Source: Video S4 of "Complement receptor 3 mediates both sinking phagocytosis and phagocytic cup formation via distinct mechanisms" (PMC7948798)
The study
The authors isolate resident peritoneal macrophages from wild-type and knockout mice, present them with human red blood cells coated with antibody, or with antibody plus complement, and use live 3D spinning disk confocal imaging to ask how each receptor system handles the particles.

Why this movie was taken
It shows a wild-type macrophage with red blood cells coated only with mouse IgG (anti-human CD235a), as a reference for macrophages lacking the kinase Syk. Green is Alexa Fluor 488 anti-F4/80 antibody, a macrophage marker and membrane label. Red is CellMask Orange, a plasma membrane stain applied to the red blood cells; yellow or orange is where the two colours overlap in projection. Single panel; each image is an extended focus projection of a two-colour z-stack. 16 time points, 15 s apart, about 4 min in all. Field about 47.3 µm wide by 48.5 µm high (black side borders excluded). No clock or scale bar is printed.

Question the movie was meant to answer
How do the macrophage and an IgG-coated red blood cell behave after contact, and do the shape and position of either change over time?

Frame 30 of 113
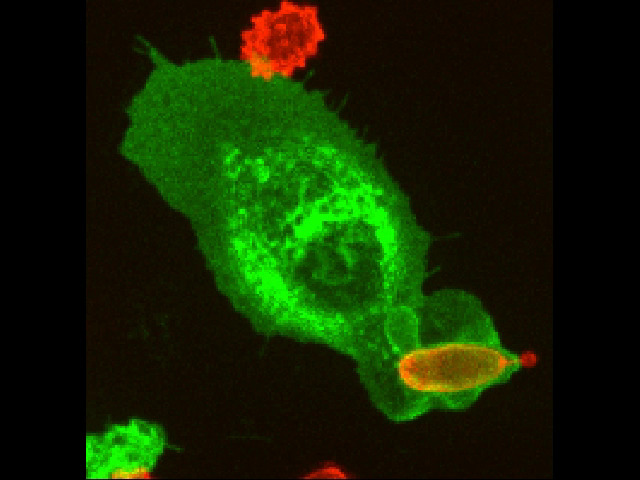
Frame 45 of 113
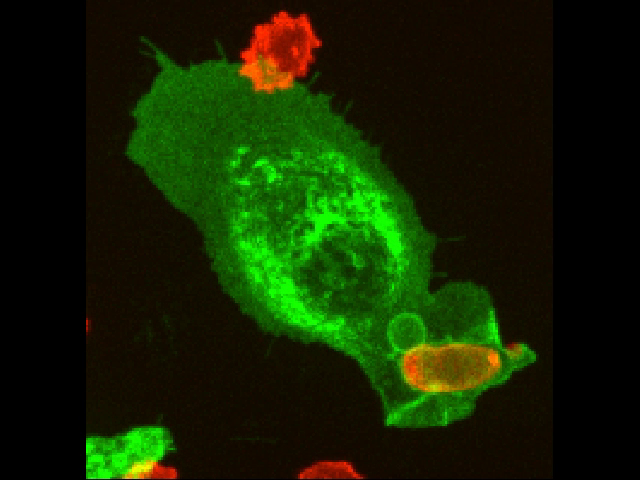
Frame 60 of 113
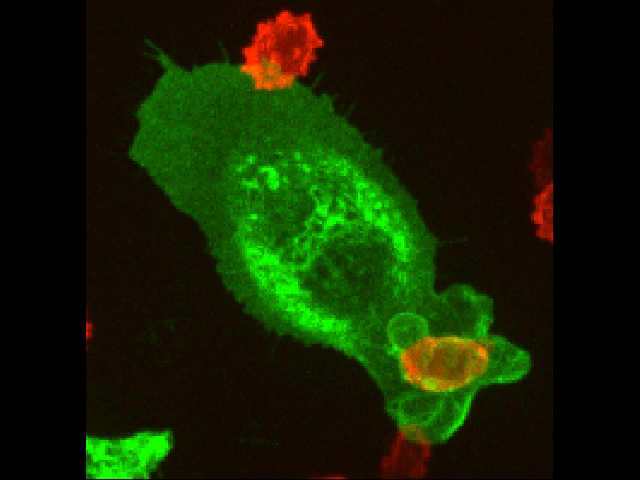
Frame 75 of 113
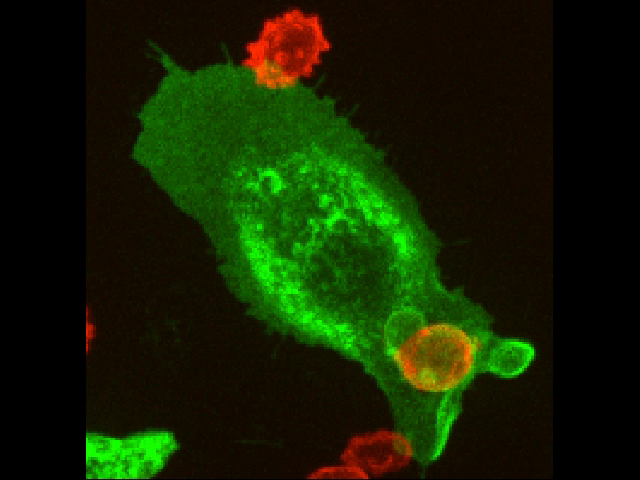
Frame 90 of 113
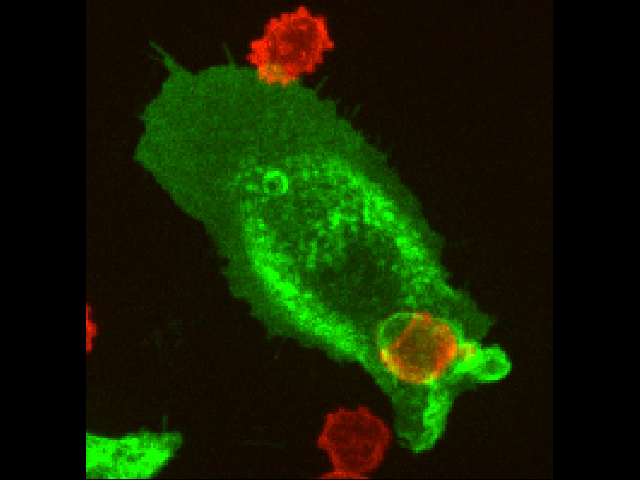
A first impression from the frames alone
A large vacuole appears to fuse with the phagosome just after closure. Seen: a complete vacuole ring at frame 45 becomes an open keyhole outline continuous with the prey compartment by frame 55, and no shared wall returns. The prey bulges toward the opening and then shortens and widens. Known: macropinosomes can fuse with phagosomes in Dictyostelium. Inference: fusion delivers fluid and membrane in one step and lets a compressed prey relax. Its timing right after cup closure suggests fusion might depend on sealing.

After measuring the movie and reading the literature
Fluid-filled vacuole merges with a just-sealed phagosome
In one filmed mouse macrophage, shortly after it pinched closed around an antibody-coated red blood cell, a neighbouring fluid-filled vacuole opened into the new compartment: the wall between them vanished, red membrane dye from the prey appeared on the vacuole's wall, and the prey bulged into the space.

This is one event in one cell, with no repeat in four other testable movies. The tests that would settle it, single optical planes and a fluid marker, cannot be run on these projections.

A macrophage that swallows a red cell seals it into a phagosome, which matures by fusing with other compartments. Here one such fusion is large enough to see. Frames 45 and 55 are consecutive 15 s images. At tp6-7 a closed F4/80-lined ring about 3.6 um across lies against the nuclear side of the phagosome. At tp8 the shared wall is gone: its contrast falls from about 1.4-1.7 to 0.11 and stays at or below 0.27 through tp10, while the opposite rim keeps its brightness. The outline goes from keyhole to a single round compartment, with the red cell beside a clear crescent where the vacuole was.

The prey's membrane dye gives a second test. On the vacuole's far rim it is at bleed-through level at tp4-7, marginal at tp8, and three to four times higher at tp9-11 at the same green brightness. The cell-wide red/green slope stays flat. Some evidence is weaker or contrary: tp8 lies within the control range, one control reaches 5.8, the tp11 interval touches that value, and an unexplained green peak sits inside the vacuole at tp9. Taken together, wall loss, dye and prey entry still favour fusion, at about 90%.

The prey's tip is severed between tp5 and tp6, so fusion follows by roughly 15-45 s. The vacuole had been beside the extending cup without visible mixing. That order fits a requirement for sealing, but sealing was not measured and the cause is untested. In S9 and S14, pale compartments of uncertain identity stay separate from nearby prey.

The mechanical claim is not supported. Shortening and widening begin when the tip is cut, before the wall opens, although they speed up afterwards. In Video S2 a squeezed red cell rounds with no visible vacuole, more slowly. Calling the vacuole a macropinosome is inference.

The source paper uses this movie to show tip pinching; the passages, legends and figures examined (Figures 1, 4, 10-12) do not mention vacuole fusion. The nearest opened paper shows macropinosomes clustering on and fusing with Dictyostelium phagosomes and notes mammalian infection examples. What remains new is one clear example in a primary macrophage with antibody-coated prey, and a timing worth testing.

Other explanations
1. Projection: the vacuole slides over or under the phagosome. Against: overlapping rings should show crossing contours; none is seen at the former wall at tp8-10, dye reaches the far rim, and one contour results. For: no single planes, and an unexplained green peak inside the vacuole at tp9. About 5%.
2. Bleed-through, chroma compression or prey glare explains the red rim. Against: same green level before and after, flat cell-wide slope, local background subtracted. For: tp8 is within the control range, the highest control is 5.8, and compression boxes are visible in the red channel. About 7% for the dye evidence alone; wall loss and shape stand without it.
3. The vacuole was always an open pocket of the cup. Against: closed ring and no dye at tp6-7. For: an out-of-plane neck is invisible in projection, and the outline is keyhole-shaped at tp4. About 4%.
4. Lipid exchange or hemifusion only. Against: wall loss and entry of prey into the space. About 1-2%.
5. The space is another large endosome or old phagosome. About 30%; changes the label, not the fusion.

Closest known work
Nearest opened: PMC13143211 (by keyword), J Cell Sci 2026, Dictyostelium: macropinosomes cluster on phagosomes within 30 s of engulfment and early macropinosomes fuse, by dextran pulse-chase, PIKfyve dependent. Same: early macropinosome-phagosome fusion. Differs: amoeba, content marker, many events counted. It also says such fusion has been observed in mammalian cells during infection and cites Salmonella and Shigella in non-phagocytic cells. Left as new: one visible example in a primary mouse macrophage with IgG-coated prey, one large vacuole, timed against tip scission.
PMC4868309 (abstract opening only): macropinosomes in Shigella invasion of epithelial cells.
PMC3335809 (abstract opening only): Rab20 and IgG-erythrocyte phagosomes in RAW264; same prey type, no large-vacuole fusion mentioned.
PMC2998430 (abstract opening only): fusion between Leishmania vacuoles in macrophages.
PMC9630563 (keyword search only): no match for fusion phrases.
Older work not openly licensed was not searchable and may hold the same case.

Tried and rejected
Slow opening over 10 frames: rejected, it is one step. Bleaching or focus loss of the wall: rejected, far rim unchanged. Red rim as bleed-through: unlikely at tp9-10, not excluded at tp8 and weaker at tp11. Septum values at tp11-13: discarded as wall tests because the window lies inside the prey. Prey relaxation caused by fusion: not supported. S5 as a repeat: rejected, apparently the same cell. Vacuole and control-ring centres were hand placed. Literature searches covered openly licensed titles and abstracts only.

